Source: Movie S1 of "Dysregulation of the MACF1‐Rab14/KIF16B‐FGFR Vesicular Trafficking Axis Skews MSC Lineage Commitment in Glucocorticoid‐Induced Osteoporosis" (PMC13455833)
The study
The authors ask whether the cytoskeletal linker protein MACF1 has a role in the intracellular transport of FGF receptors in mesenchymal stem cells, and in their choice between bone and fat fates. They use mice and the mouse mesenchymal line C3H10T1/2, with MACF1 knocked down or overexpressed, or with dexamethasone treatment.

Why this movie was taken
It is probably the control (sh-NC, non-targeting shRNA) of a pair with MACF1-knockdown cells. Live cells express mCherry-FGFR1 (red) and were imaged after 20 ng/mL FGF2, by spinning-disc confocal according to the figure legend, at 1 frame per 10 s. The paper does not say what the green channel labels. Single panel; no clock is printed. White and yellow circles: FGFR1-positive vesicles; white arrowhead: immobile reference point; yellow arrow: direction marker added by the authors. Scale bar 25 µm.

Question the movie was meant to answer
Where are the FGFR1-positive vesicles in these cells, and do they change position over time, and if so how far and in which direction?

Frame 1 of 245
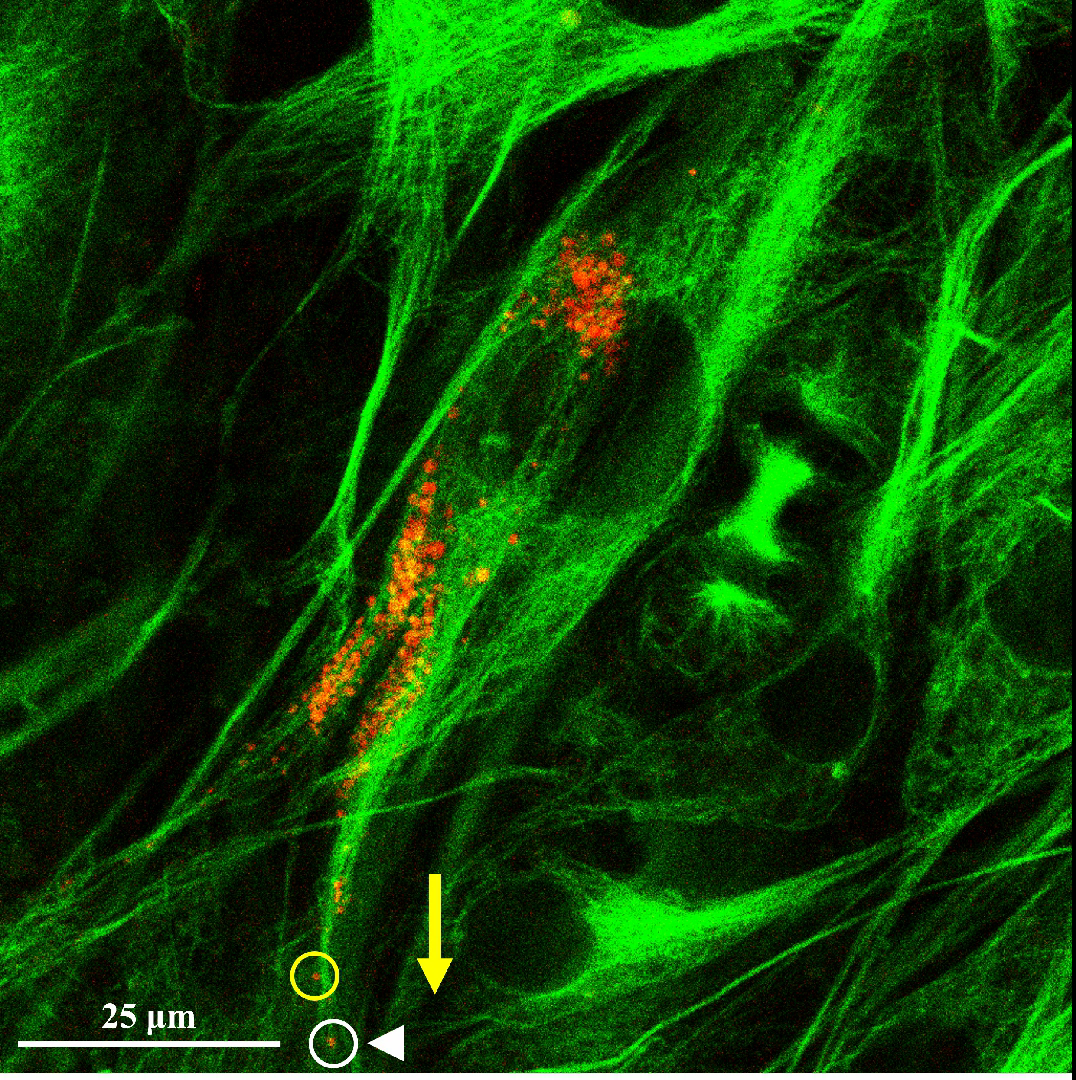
These are mesenchymal stem-like cells, which read FGF2 through the surface receptor FGFR1. In other cells, ligand-bound FGFR1 is endocytosed and sorted for recycling or lysosomal degradation, while newly made receptor travels outward from the Golgi. Both routes use microtubules, with kinesins generally carrying cargo toward the periphery and dynein toward the cell centre. MACF1 links microtubules to actin, so the study asks whether it supports this traffic; this is probably the control, with MACF1 intact.

The unnamed second label probably marks microtubules: it shows long, bundled filaments, and a neighbouring cell displays what looks like a late-anaphase spindle, with a dense midzone, an adjacent dark band where chromosomes would lie, and a polar aster.

One elongated cell holds nearly all the visible mCherry-FGFR1, probably because it expresses the construct strongly. Its receptor is concentrated in vesicles, packed at one end of the nucleus and strung in files along the filaments on the other side, thinning into a tapering process. The pool probably mixes endosomes, lysosomes and secretory carriers, since mCherry survives acidic compartments. The two circled vesicles lie far out along this process, about 6–7 µm apart, where sparse cargo makes individual tracking possible. The authors' arrow points outward, but one frame cannot show movement.

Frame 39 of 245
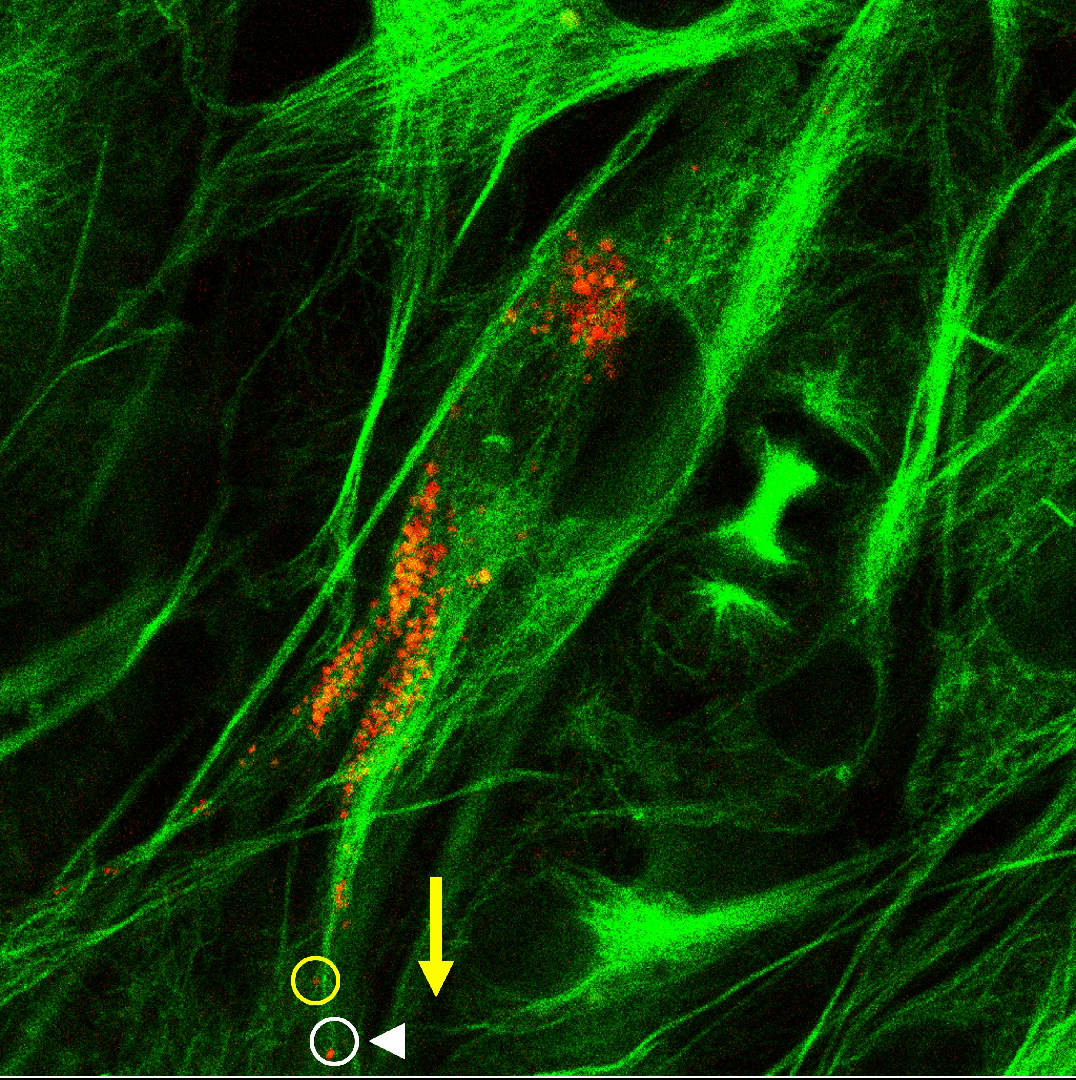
The cell is moving only a small part of its FGFR1 cargo: the dense packs beside the nucleus and along the filaments keep their overall shape, while scattered vesicles at their edges and in the thin processes change position. The white-circled vesicle now lies roughly 0.8 µm farther outward, after allowing for a slight rescaling of the picture, whereas the yellow-circled one has hardly moved. Neighbours in the same process thus behave independently, which fits intermittent motor-driven steps, although so short a displacement could also be tethered jiggling.

A bright vesicle now stands just outside the perinuclear pack where none was clear before; it may have left the pack or entered the focal plane. A lone vesicle farther out on that side, visible from the start, has shifted by only about 0.5 µm. In the side process, FGFR1 spots now stand out along the filaments where few were clear before. They may have travelled there, but fine filaments also changed in visibility, so a small focus shift is possible.

The dividing neighbour's spindle has barely changed. The opening image is held until now, so this is one imaging step, nominally 10 s at the stated rate, whatever the frame count suggests.

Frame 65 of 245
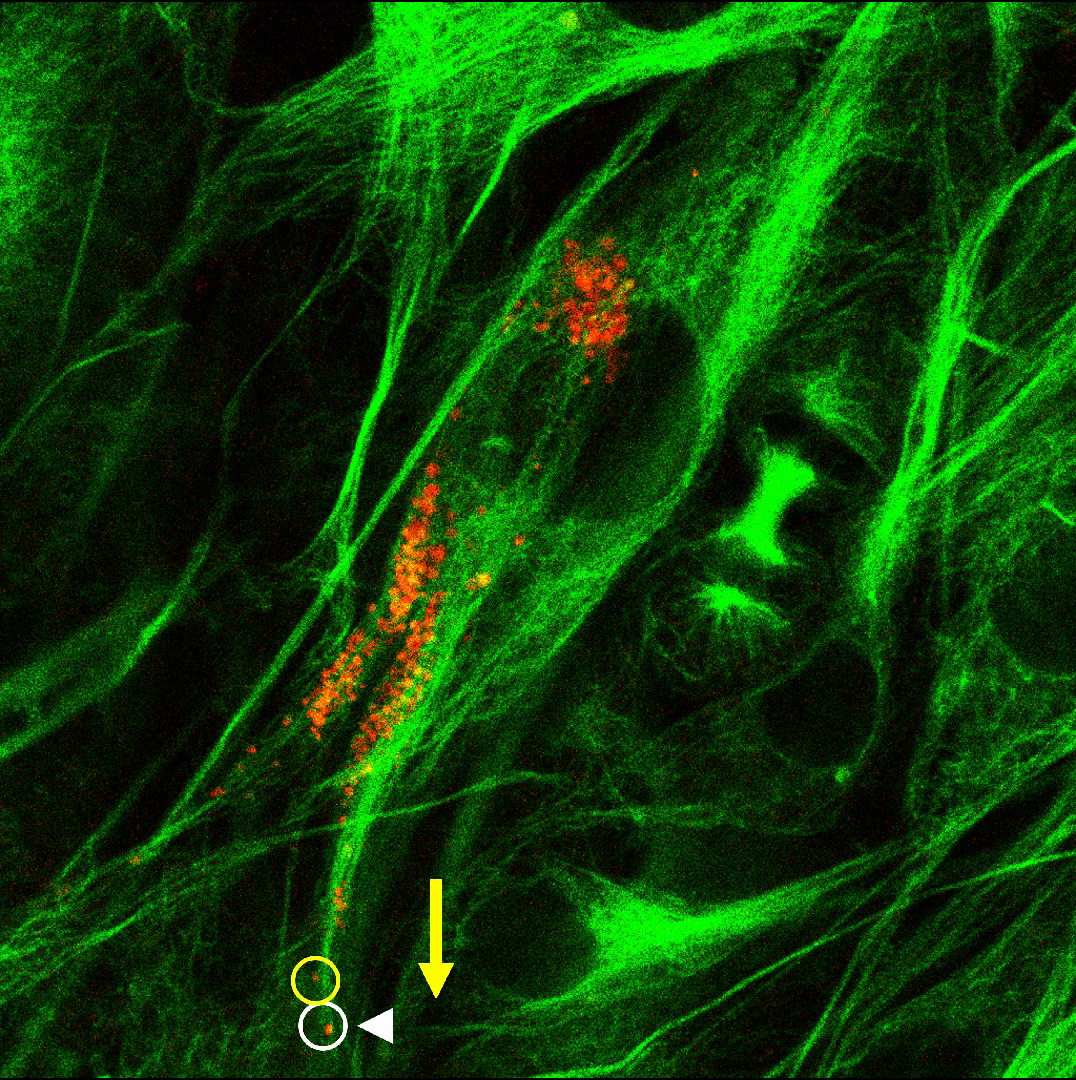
The white-circled FGFR1 vesicle has reversed and now lies nearer the cell body, against the authors' arrow. It covers about 2.4 µm in two image steps, roughly 1.7 µm of it in the first, while the yellow-circled vesicle stays nearly in place, so the gap between them closes from about 7 to 5 µm. A displacement this long beside a stationary neighbour makes tethered jiggling or whole-process drift less likely. It fits endosome-like cargo switching between opposing motors, probably dynein for this inward leg, although neither motor use nor filament polarity is shown. The arrowhead has shifted along with the white circle, so it is not a usable fixed reference here.

In the side process, two FGFR1 spots now lie closer to the cell body than the comparable spots did before, perhaps also inward runs, but their identities are uncertain. The lone vesicle beyond the perinuclear pack stays within about 1 µm of its place. The dense perinuclear and filament-aligned pools keep their shape, so transport still involves a minority of the cargo. The neighbour's spindle is essentially unchanged.

The filament view first moves further from the opening image and then back toward it, so either the focus swings or the images are not in strict time order; the direction of the white-circled displacement is therefore less sure than its size.

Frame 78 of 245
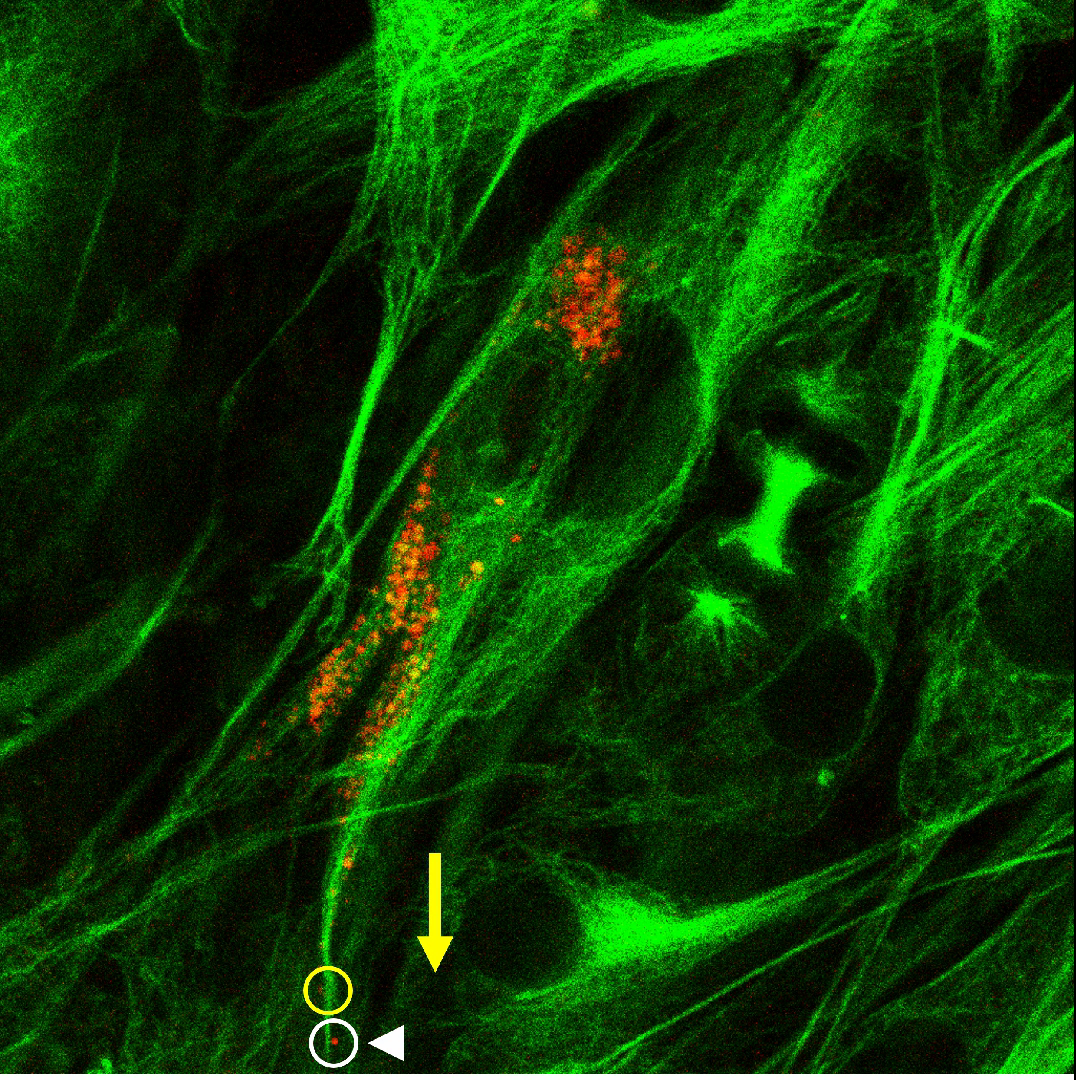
The scene changes abruptly, and the change is more than vesicle transport. In a single image step both circled FGFR1 vesicles shift the same way, about 1.6 µm toward the tip and a little sideways, as the filament bundle beside them bends. The process or the optical section has moved, so this is not good evidence that the white-circled vesicle reversed again; the yellow-circled one is faint but still detectable.

The lone vesicle beyond the perinuclear pack, steady until now, has vanished. The small cluster farther up the main process has given way to separate spots about 2 µm nearer the cell body, and most spots have gone from the side process. The perinuclear and filament-aligned pools remain in place, as expected for largely retained cargo, although fine filaments change across the neighbouring cells too.

In the dividing neighbour, the two polar asters lie about 1.5 µm farther apart around a straighter, slightly narrower midzone. Human RPE-1 spindles elongate at about 2.4 µm per minute in early anaphase (PMC8098747), or 0.4 µm in a nominal 10 s step, so a jump this large is hard to explain by one step of elongation. A focus jump, missing time or images out of order would explain it better.

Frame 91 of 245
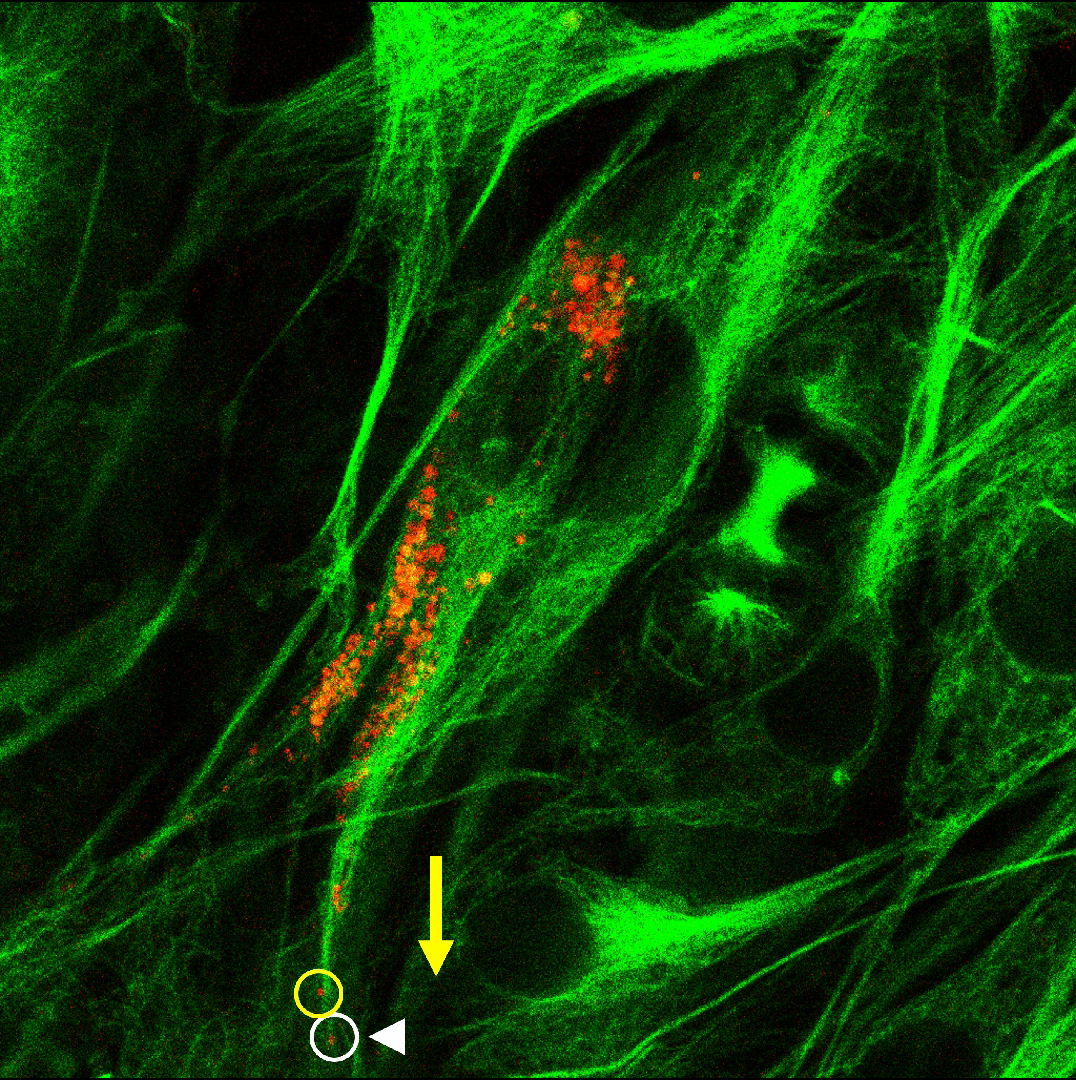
The cell now looks almost as it did at the opening, so most of the last change has been undone rather than continued. The lone FGFR1 vesicle beyond the perinuclear pack is back within about 0.3 µm of its opening site, the small group in the main process is again a cluster at nearly its first position, spots have returned to the side process, and the filaments match the opening view more closely than the preceding image. Independent vesicles would hardly all reverse together, so this is not an outward run of the small group. The preceding image probably belongs to another focal plane or another moment.

The white-circled vesicle lies about 0.5 µm from both its preceding and its opening positions, so it shows no clear net transport. The yellow-circled one has barely moved since the preceding image, but lies about 1 µm nearer the tip than at the opening, close to the filament bundle. That is a small outward shift, which bending of the process may partly explain.

In the dividing neighbour, the asters are about 1 µm closer together again. Anaphase spindles are not expected to shorten this way, so the earlier separation did not record real-time elongation followed by retreat, and no furrow has formed.

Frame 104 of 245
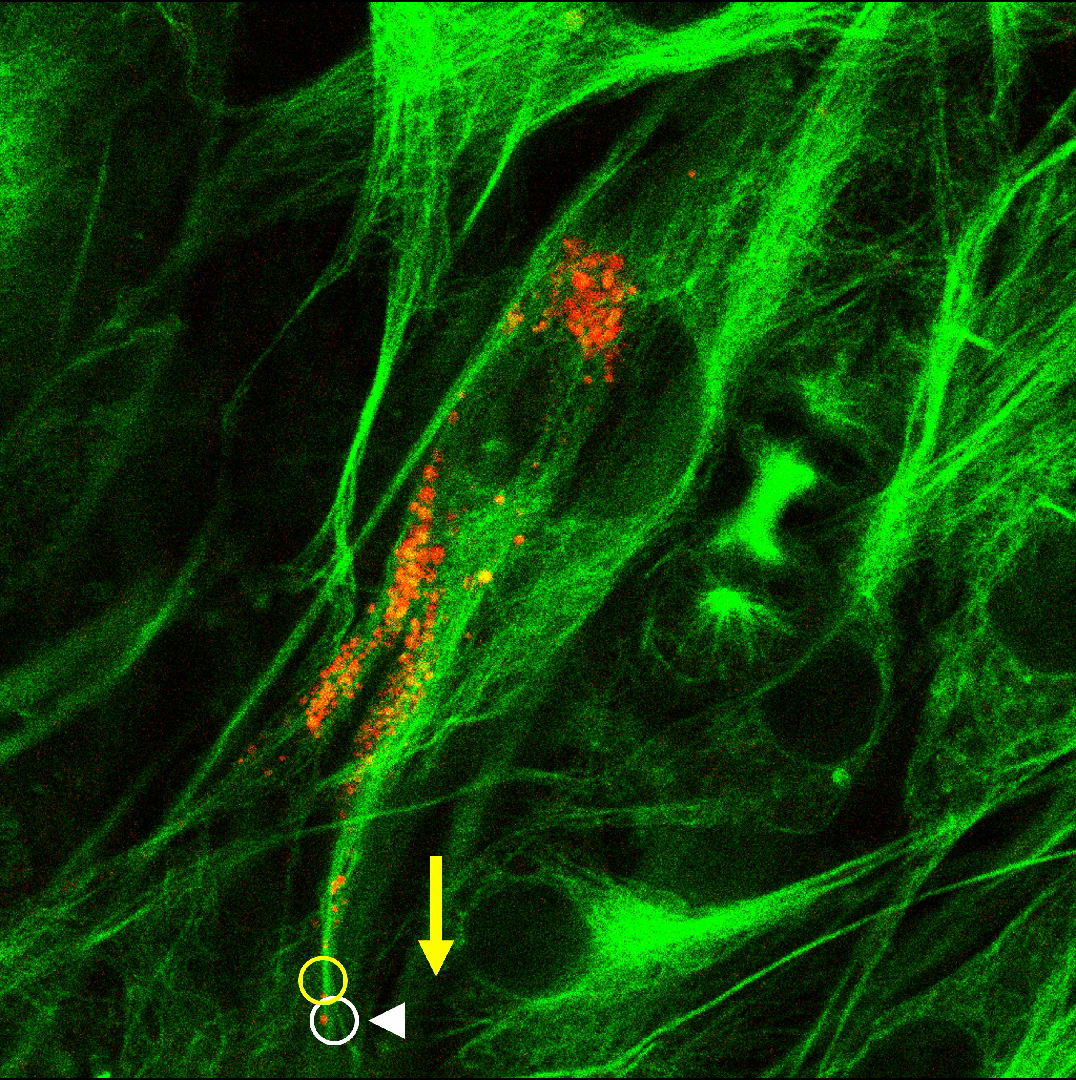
The cell again shows small inward displacements of FGFR1 cargo far out in the main process. The spot now assigned to the white circle lies roughly 2 µm nearer the cell body and sits on the filament bundle at the circle's edge. A faint spot remains at the yellow-circled vesicle's previous place, now at the rim of a circle that has itself moved inward, so the bright spot is probably not that vesicle carried outward. Farther up, the small group has begun to divide, one part lying 1–2 µm nearer the cell body while another stays, and faint spots trail beyond it along the filaments. Some cargo is thus probably exchanging along this track.

Spots have gone from the outer side process but persist near its base. This repeated coming and going fits vesicles drifting through the focal plane at least as well as transport. The lone spot beyond the perinuclear pack has barely moved, and the large pools hold, as expected if most cargo is retained.

The neighbour's midzone is no narrower and its asters are apart by only about 0.3 µm more, close to the measuring limit, so furrow progression remains unsupported.

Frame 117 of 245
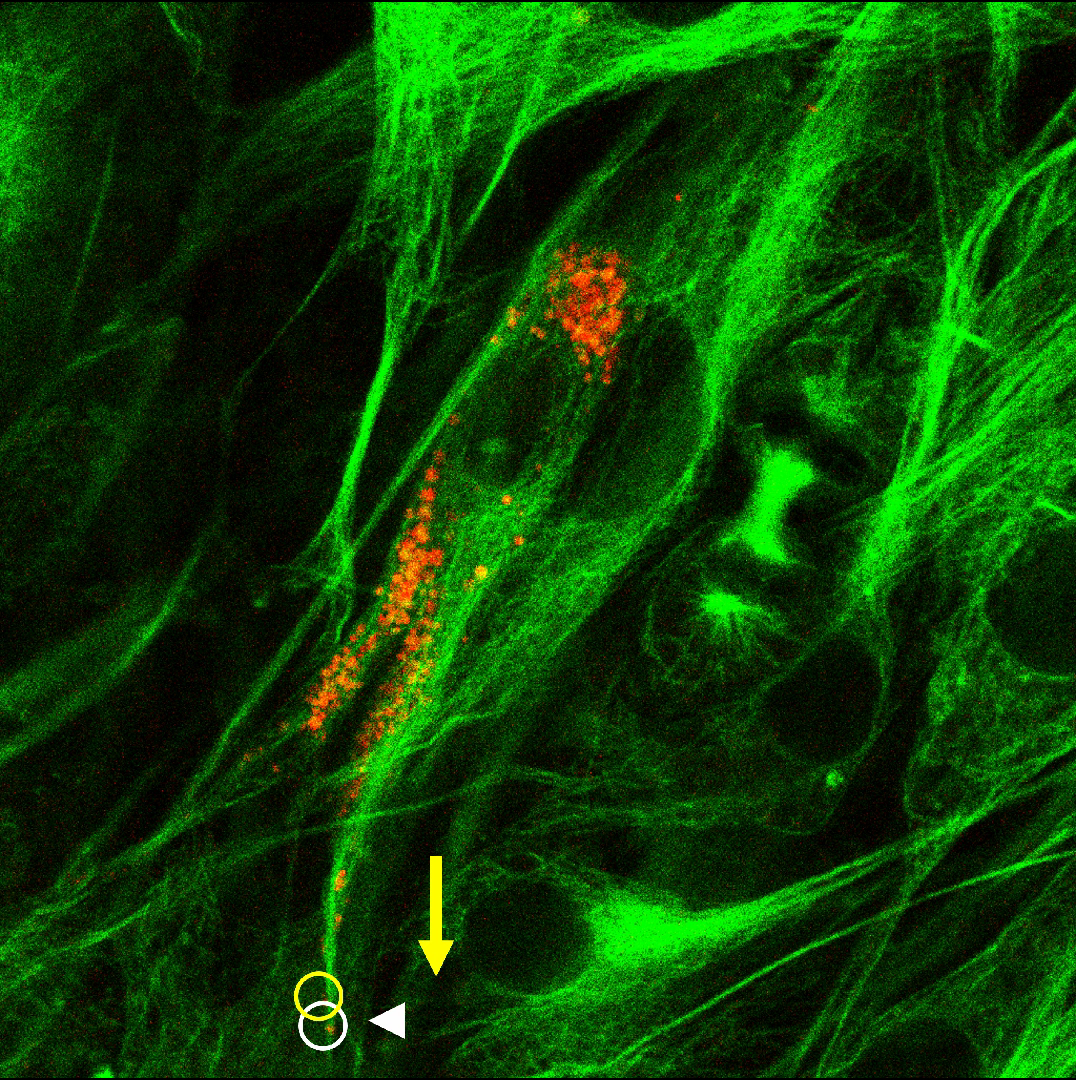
The cell now shows its clearest inward displacement of FGFR1 cargo away from the main process. The lone spot beyond the perinuclear pack, which held its site until now, lies about 2.5 µm closer to it, whereas the pack and nucleus have hardly moved, so cell drift does not explain the shift. If this is the same vesicle, the move fits dynein-type transport toward the cell centre.

Far out in the main process, the authors' yellow circle has advanced outward, along their arrow, and now overlaps the white one, but the vesicle has not: a faint spot remains at the same place as before, and only the circle has been moved over it. The brighter spot remains within the white circle, roughly 1 µm farther outward, which suggests a small reversal. Cargo may thus move both ways in this cell, without one common flow.

The dense FGFR1 stores hold their shape. The neighbour's asters lie perhaps 0.4 µm farther apart and its midzone is slightly more upright, which could be slow elongation but is close to the measuring limit; no furrow is visible.

